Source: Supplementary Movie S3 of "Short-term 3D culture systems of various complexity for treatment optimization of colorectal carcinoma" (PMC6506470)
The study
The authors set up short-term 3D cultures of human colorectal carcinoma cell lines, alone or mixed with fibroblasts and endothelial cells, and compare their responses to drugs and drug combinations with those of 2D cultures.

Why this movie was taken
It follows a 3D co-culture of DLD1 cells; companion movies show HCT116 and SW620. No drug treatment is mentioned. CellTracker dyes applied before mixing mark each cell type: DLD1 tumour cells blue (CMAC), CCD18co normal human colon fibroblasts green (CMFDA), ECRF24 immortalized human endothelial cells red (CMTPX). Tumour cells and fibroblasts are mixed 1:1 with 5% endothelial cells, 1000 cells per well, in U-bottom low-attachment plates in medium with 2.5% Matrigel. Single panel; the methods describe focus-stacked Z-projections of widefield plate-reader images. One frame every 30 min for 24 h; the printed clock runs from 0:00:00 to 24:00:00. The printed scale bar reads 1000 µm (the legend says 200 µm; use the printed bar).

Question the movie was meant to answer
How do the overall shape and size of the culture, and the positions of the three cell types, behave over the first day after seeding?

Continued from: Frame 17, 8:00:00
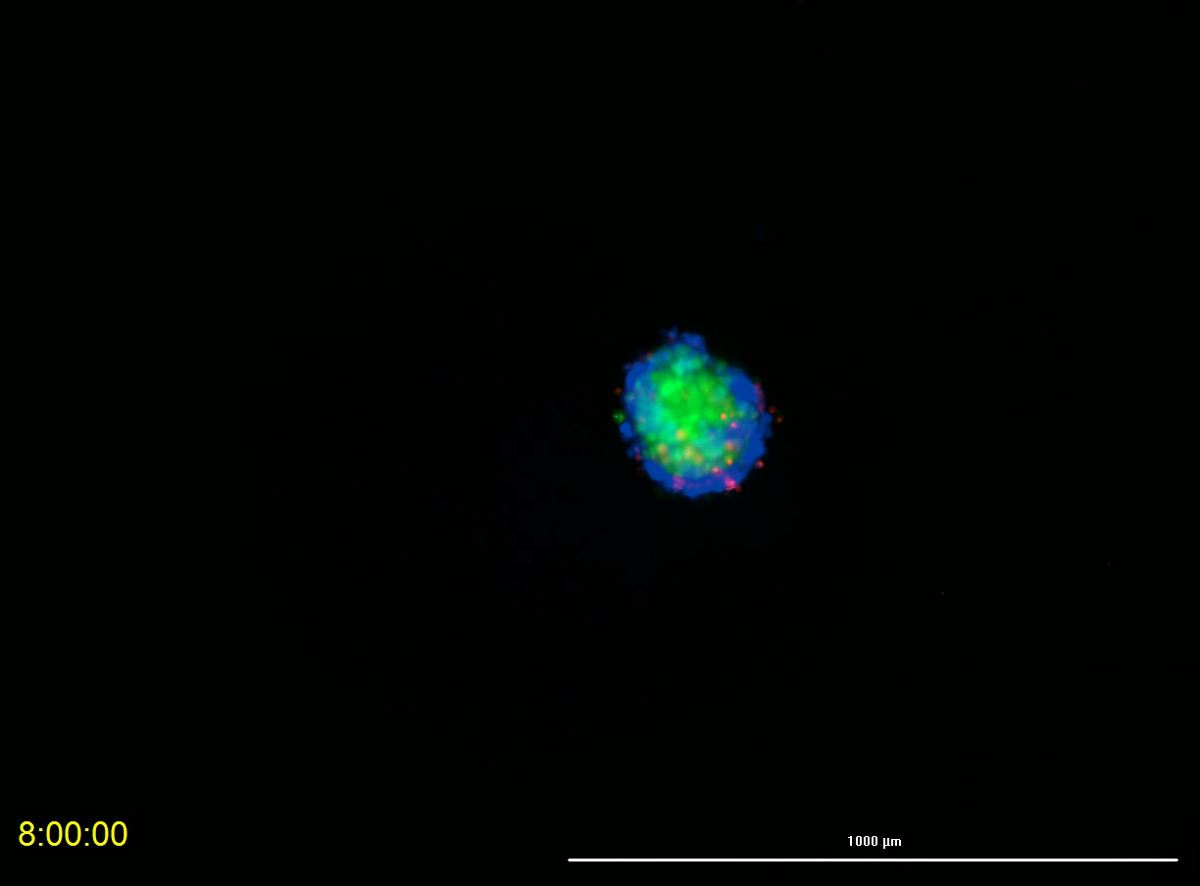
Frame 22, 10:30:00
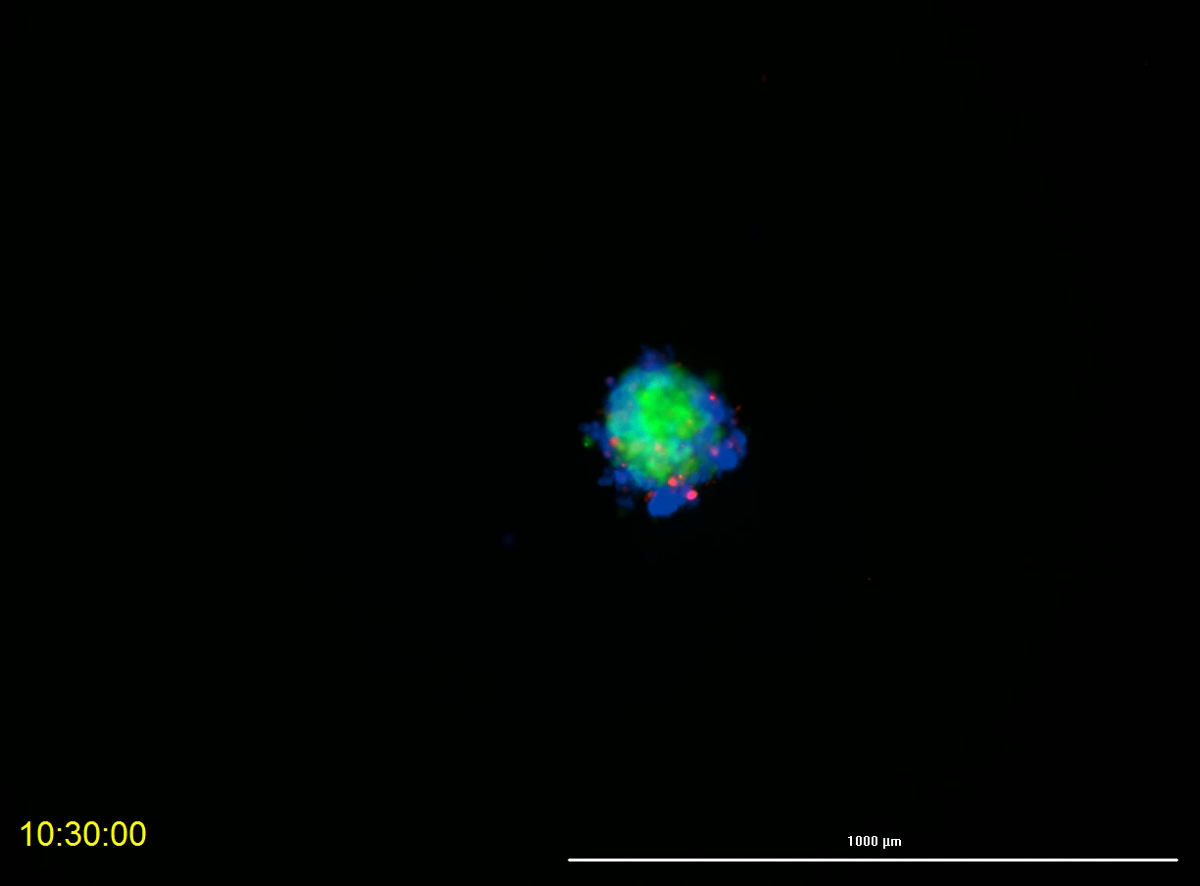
The DLD1 rim is separating into two parts: its lower and flank sides break into knots, while cells nearer the fibroblasts keep a ring of CMAC over the core's margin. The smooth lower band begins to notch by 9:00. By 10:00 it has divided into a bulging lower knob, a thick flank clump and smaller tags, and the loose upper cap persists. These projections keep the overall span near 280 µm, so outward compaction has stalled even as the core rounds and narrows slightly.

The outer DLD1 cells probably adhere to one another more strongly than to fibroblasts, so they bunch up as the core tightens or turns beneath them. DLD-1 cells do need E-cadherin to form proper spheroids (PMC5773514). Tilting of the aggregate could also bring knobs into profile. My picture of steadily minimised surface was therefore too simple.

The inner CMAC ring is widest along one side, and the CMAC-poor window over the fibroblasts narrows from about 110 to 90 µm. This could be DLD1 cells creeping over or under the core, or the core itself shrinking within the ring.

Endothelial cells now form two bright spots at the base of the lower knob, perhaps small clusters, but no network.

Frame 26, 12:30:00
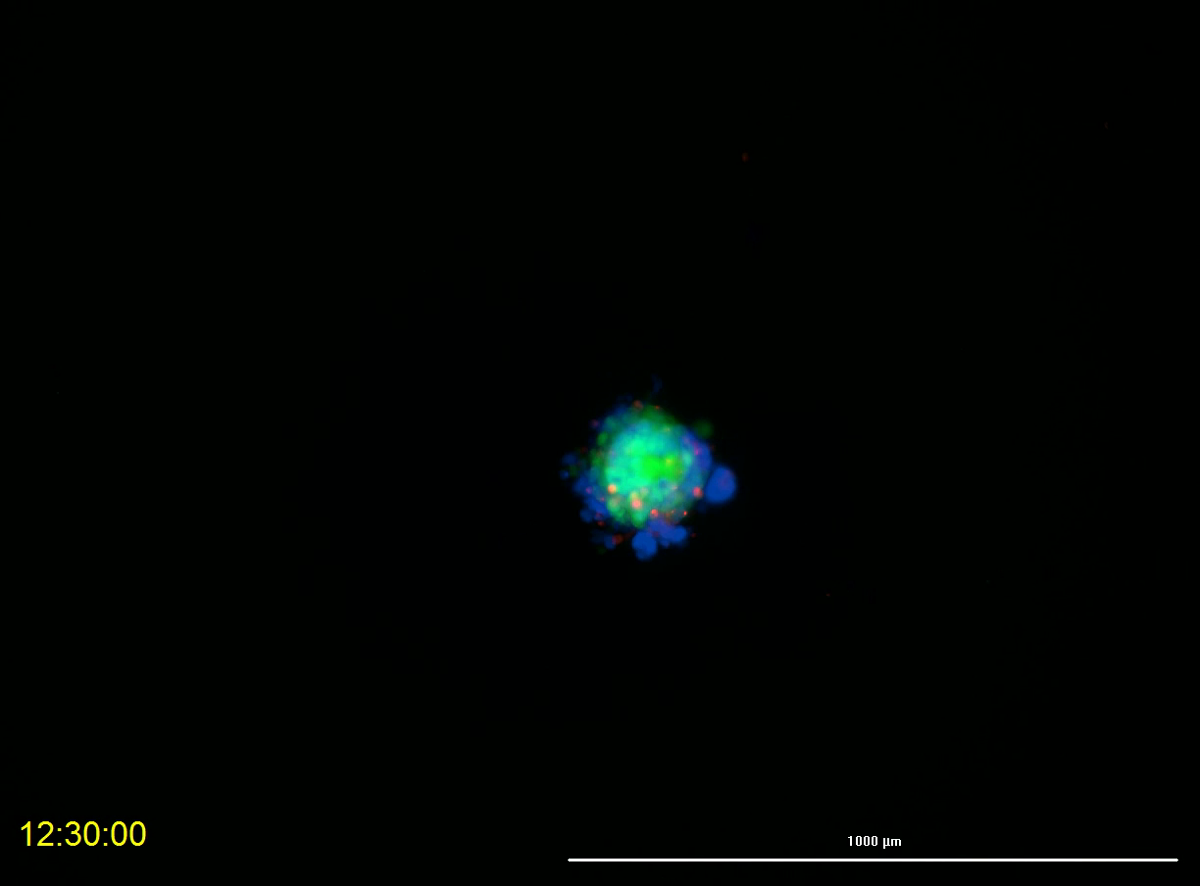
DLD1 cells are closing over the fibroblast core while the outer rim resolves into discrete tumour nodules. The CMAC ring on the core now covers most of it, and its central fibroblast-only window shrinks from about 90 to 50 µm. Because the window narrows from its edges and stays fairly sharp, tumour cells advancing above, below or just inside the core explain it better than general dye transfer, though the projection cannot give their depth.

The flank clump rounds up by 11:30 and is now a smooth nodule about 50 by 60 µm, with a narrow cleft on its core side. The lower knob divides into smaller rounded lobes. Nodules rounding while still beside the core support DLD1–DLD1 adhesion, probably through E-cadherin, exceeding adhesion to fibroblasts; tilting alone would not explain the new cleft. The core narrows to roughly 180–190 µm, but these projections hold the overall span near 270–290 µm.

The upper DLD1 cap thins to a wisp, exposing round CMFDA-positive cells at that edge. The brightest endothelial spot in the lower knob fades from view, perhaps by dispersing or shifting depth, while others overlap the lower core. There is still no network.

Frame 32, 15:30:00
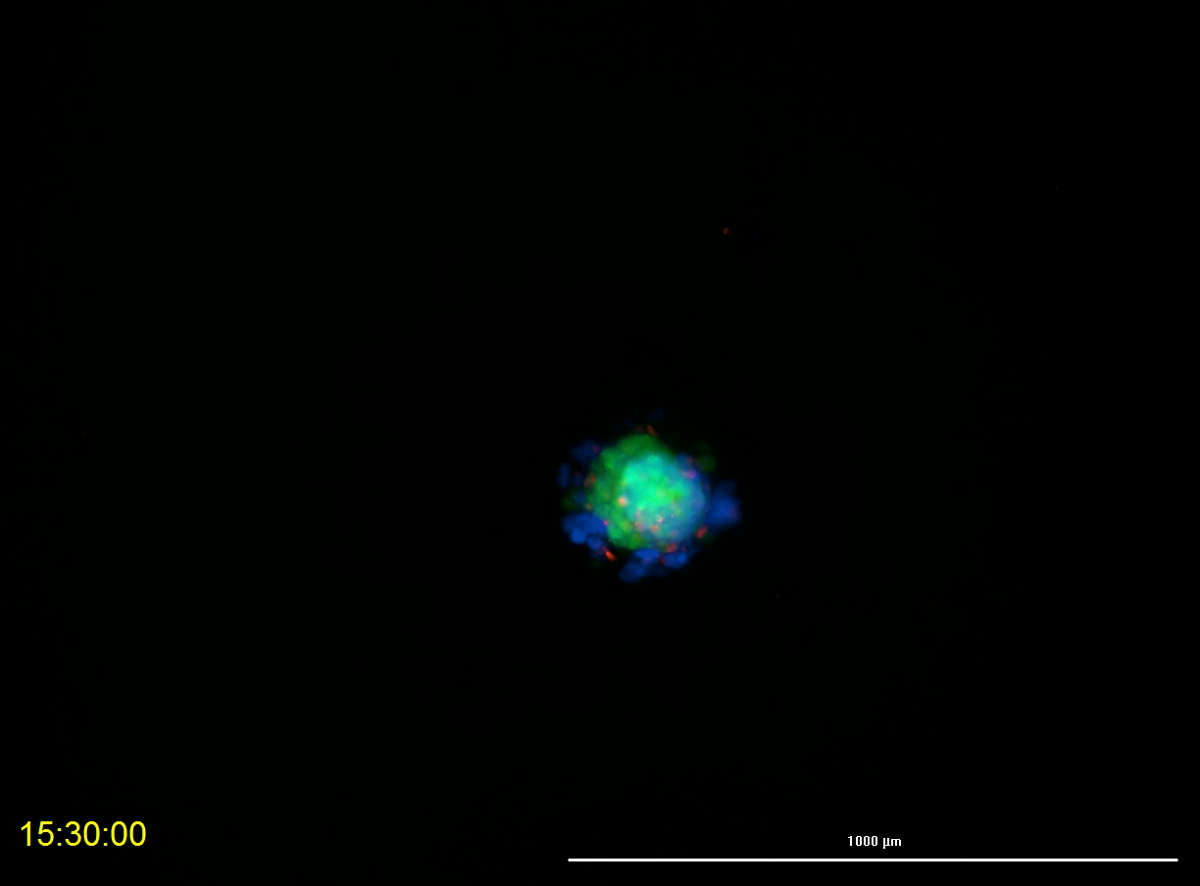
The fibroblast core has largely stopped compacting, while DLD1 cells finish closing over part of it. The CMFDA-labelled core is about 185–190 µm across, no narrower than before, and the whole culture stays near 300 by 260 µm, so packing and remaining tension may be close to balance.

The central fibroblast-only window shrinks to a small spot, and the CMAC ring becomes a rounded, sharp-edged domain about 140 µm across that still covers about two-thirds of the core. From about 13:00 this domain lies increasingly toward the flank-nodule side, exposing a crescent of fibroblasts opposite. A bounded patch that closes inward and then sits off-centre fits a DLD1 layer above or below the fibroblasts better than general dye transfer, although slow tilting could move it too.

The flank nodule loses its smooth outline and blurs by 13:30, so it may be tilting out of focus rather than dispersing. On the opposite lower flank, scattered DLD1 cells gather into a new clump by 15:00, again supporting tumour cell cohesion. A few endothelial cells at the rim now look elongated, perhaps spreading along neighbours, but they remain separate.

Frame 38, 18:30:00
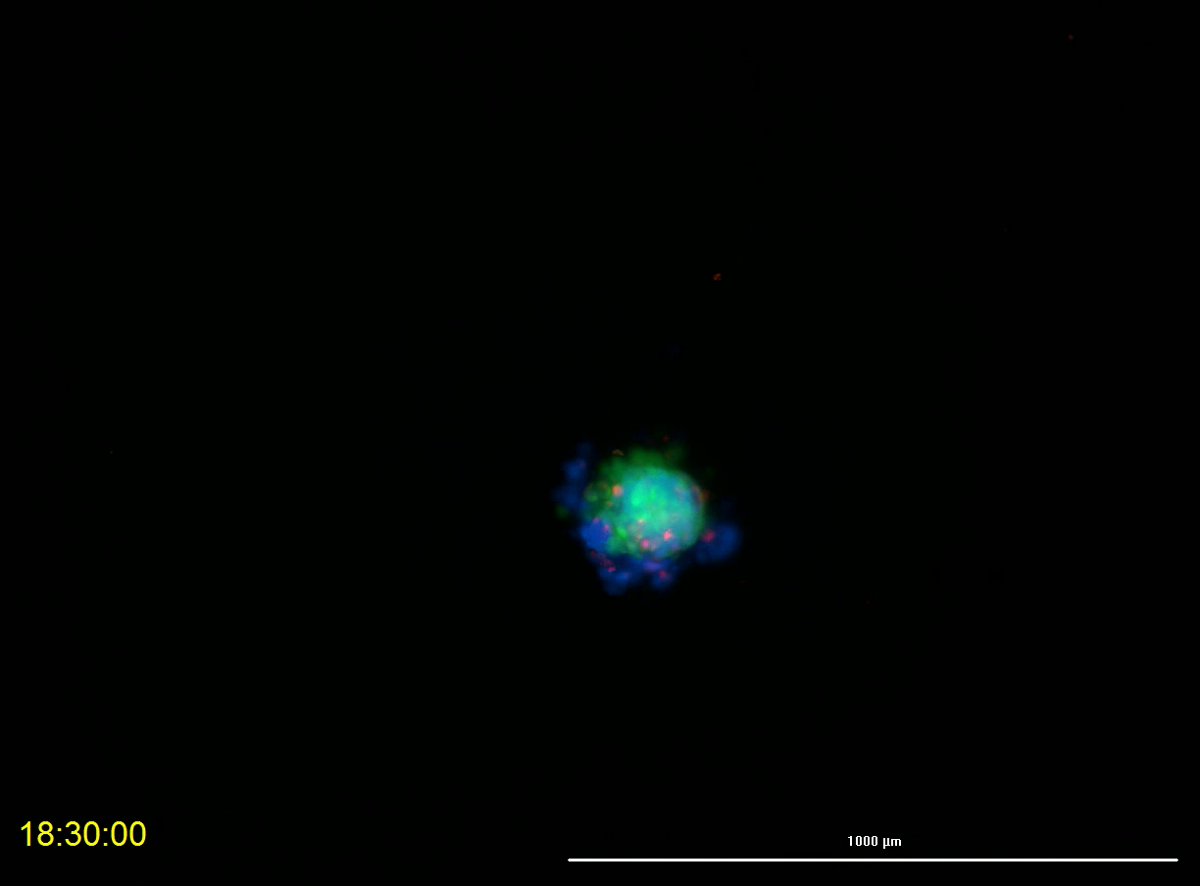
The compact body is settling into a smoother ball, while the looser DLD1 fringe remains lobed. Overall size stays near 300 by 260 µm, so packing and tension still look close to balance. The zone of CMAC–CMFDA overlap sharpens into a round domain about 135–150 µm across. Both dyes share its smooth edge, so a compact unit of mixed DLD1 cells and fibroblasts is now as plausible as the separate DLD1 layer I favoured, although overlap in depth or dye transfer remains possible.

The flank nodule drifts down as the lower lobes shift the opposite way, suggesting slow, modest turning. It regains a clearer outline by 18:30, favouring defocus over dispersal. The opposite lower DLD1 clump draws against the core, probably through adhesion.

The brightest elongated endothelial cell rounds up by about 16:30–17:00, then dims, so its elongation was not lasting spreading. Others stay as separate spots over the lower core and rim, without a network.

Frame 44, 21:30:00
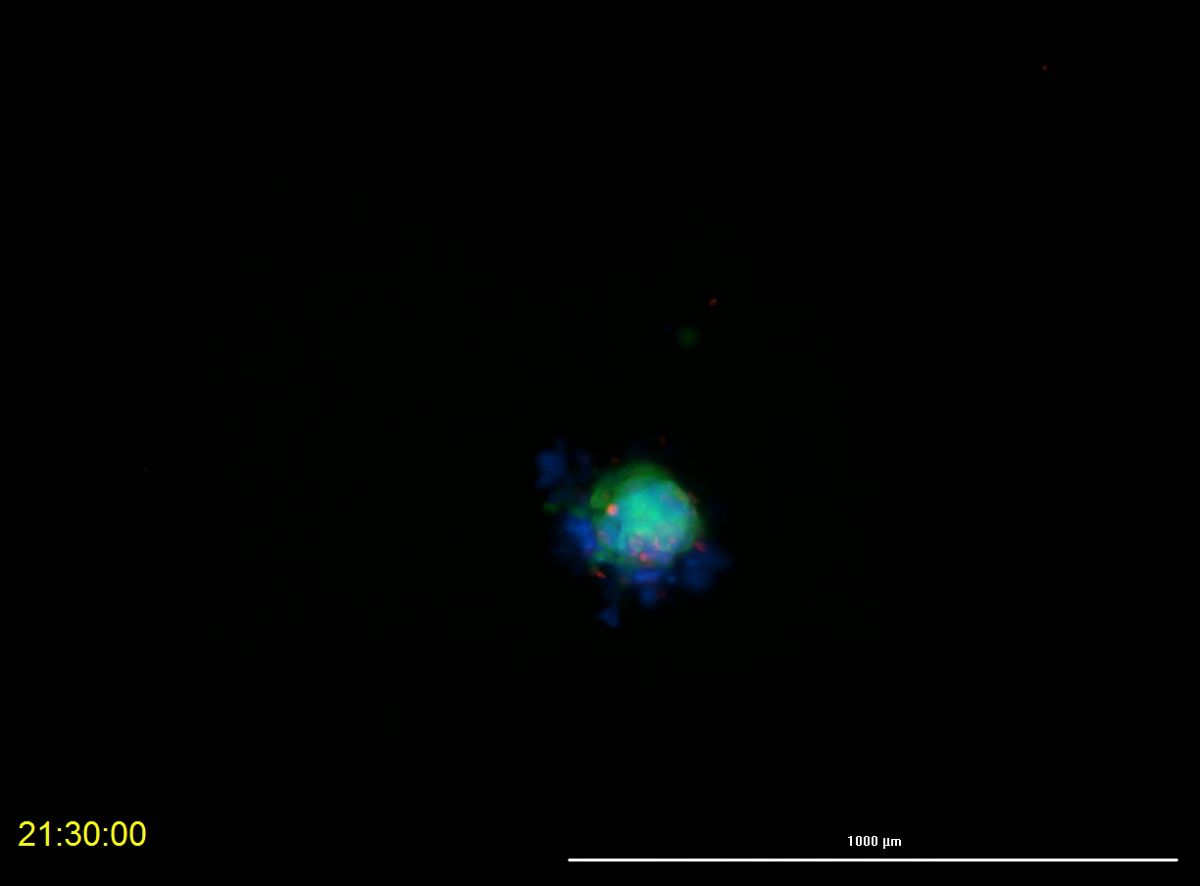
The fibroblast core is smoothing into a tight ball, while the DLD1 fringe loosens and pushes outward. Lumpy CMFDA-labelled cells at the upper edge flatten into a smooth crescent, and the core measures about 170–185 µm, yet projecting DLD1 clumps stretch the whole culture to roughly 320 by 305 µm. Packing and tension therefore stay close to balance only in the core. The upper flank DLD1 cells gather into a clump by 20:00 and separate further from the core, while a lower lobe extends on a thin neck from 20:30. Weak tumour–fibroblast adhesion, cell motility or proliferation could each contribute.

The CMAC–CMFDA domain stays about 140 µm across and covers roughly two-thirds of the core, so this compact unit is stable while the fringe around it rearranges. A blurred CMFDA-positive body, perhaps a shed cell at another depth, appears well outside the core at 19:00 and drifts about 90 µm farther away by 21:30.

The brightest endothelial spot moves from the core's edge to overlie the domain at 19:00, then returns to the edge in the last half hour, so it is probably a cell shifting along the surface or carried by slow turning. The others remain scattered, without a network.

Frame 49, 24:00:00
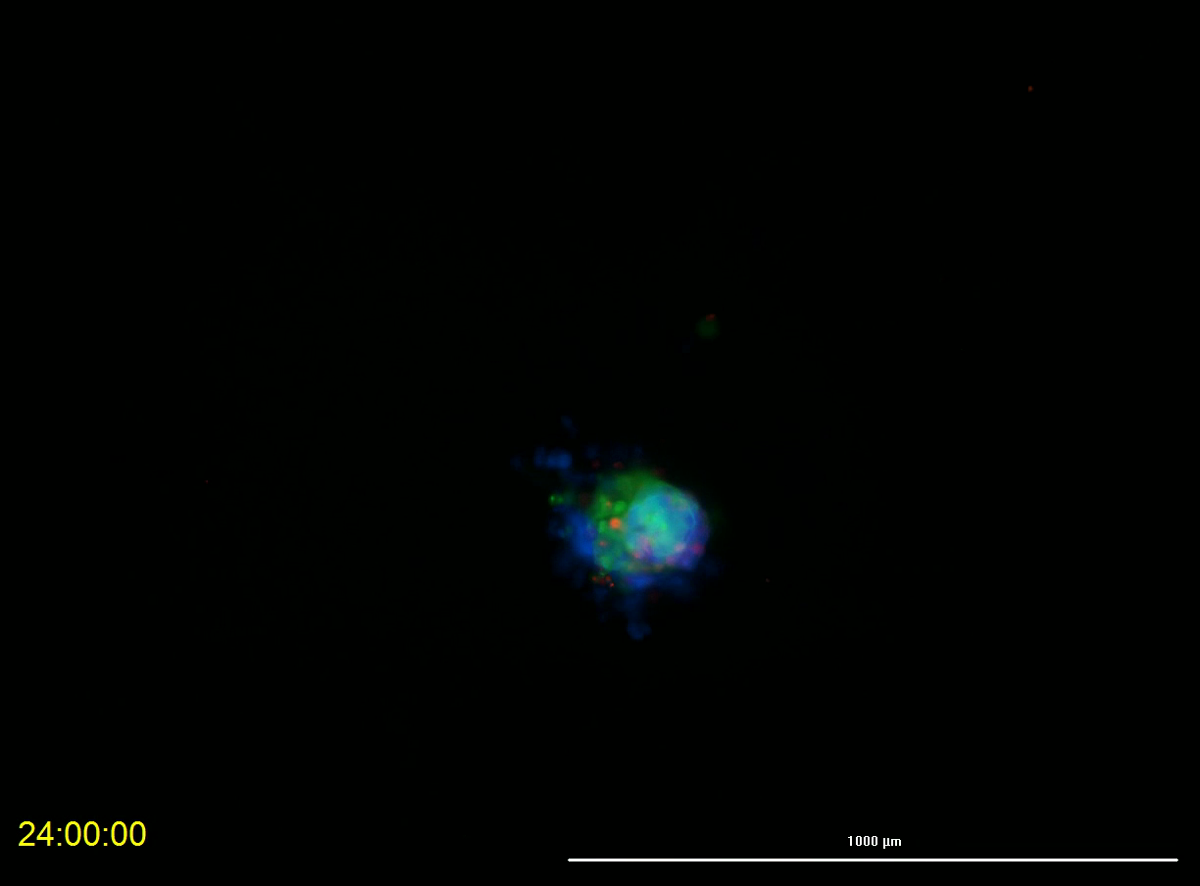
The aggregate is separating into a smooth, compact dome and a looser fibroblast-rich shoulder, rather than becoming one even spheroid. The zone sharing CMAC and CMFDA stays compact, about 125–135 µm across, but slides about 35 µm off the core's centre from 22:30, baring fibroblasts that look like separate round beads by 23:30. Only part of the core is therefore a tight ball. Slow turning could expose this side, though the beads may be fibroblasts rounding up or fragmenting; nothing here reports viability.

The upper DLD1 clump sheds small pieces from about 22:30, which spread outward, so cohesion there is weakening, through motility or shedding. DLD-1 cultures can contain poorly cohesive, more migratory cells lacking α-catenin (PMC5773514), one possible source that this movie cannot test. The opposite lower clump shrinks against the dome, perhaps reincorporated or hidden by turning. Strays now stretch the culture to roughly 350 by 365 µm.

Endothelial cells end scattered along the shoulder and lower rim, with small punctate spots but no network. Over the day, fibroblasts became the compact centre within hours, while DLD1 cells split between a lasting layer over or within the dome and a loose, changing fringe.

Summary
The non-adhesive U-shaped well makes the three cell types hold on to one another, and their shape then depends on the balance of contractile tension and adhesion. At 0:00 they form a loose layer about 800 µm across, with CMFDA-labelled fibroblasts central and CMAC-labelled DLD1 cells mainly around the rim. By 1:30 the layer has torn into linked lobes and shrunk to about 440 by 480 µm. Fibroblast actomyosin is the likely motor, with gravity helping. Lobes and gaps are largely absorbed by 5:00, and at 8:00 the aggregate is a rounded body of about 245 by 280 µm with a nearly continuous DLD1 band. The band then divides: its outer part breaks into knots (9:00–12:30), probably because DLD1 cells hold each other more firmly than they hold fibroblasts, while an inner CMAC ring closes over the fibroblast core until about 15:30. The core stops narrowing appreciably from about 12:30. By 24:00 a smooth dome sharing CMAC and CMFDA sits beside a beaded fibroblast shoulder, with loose DLD1 strays. Endothelial cells remain scattered and form no network.

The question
The movie answers the question clearly for overall size and shape, but only partly for cell positions. The culture compacts about threefold in 8 hours, fastest in the first 1:30, and has its smoothest outline near 8:00. It then becomes lobed and lopsided, and strays widen it to about 350 by 365 µm by 24:00. The HCT116 and SW620 companion cultures also start with central fibroblasts and tear and contract within the first half hour, so this early phase is not special to DLD1, but both stay compact at 24:00. Fibroblasts stay in the compact part. DLD1 cells begin mainly at the periphery and end split between the fringe and the dome. Because the fibroblast-central bias already exists at 0:00, sorting from a random mix is not shown. Endothelial cells move from mainly peripheral to scattered over core and rim. The stacked projection cannot place cells in depth, and this is one culture without a single-cell-type control.

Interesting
First, the outer part of the smooth DLD1 band at 8:00 breaks into nodules by 12:30, some cleft from the core. This could mean tumour–tumour adhesion exceeds tumour–fibroblast adhesion. I am moderately sure; core turning may contribute. DLD-1 cells need E-cadherin to form proper spheroids alone (PMC5773514). Blocking it, or separately inhibiting fibroblast myosin before mixing, would test this in the mixture.

Second, a CMAC-poor window over the fibroblasts narrows from about 110 µm at 8:00 to 50 µm at 12:30 and nearly closes by 15:30. The domain left behind, about 140 µm across, becomes the off-centre dome at 24:00. Closure from the edges suggests DLD1 cells spreading over or under fibroblasts, or mixing into them, more than general dye transfer. I am sure of the closure but not of the dome's makeup. Light-sheet imaging or sections with genetically encoded labels and epithelial and fibroblast markers would decide.

Third, late in the day fibroblasts at the shoulder look like round beads and DLD1 pieces spread outward (22:30–24:00). This may reflect cell death, loss of adhesion or shedding, or turning that exposes existing cells. My confidence is low. Viability and caspase reporters and α-catenin staining of the strays, with imaging beyond 24 h, would test it.

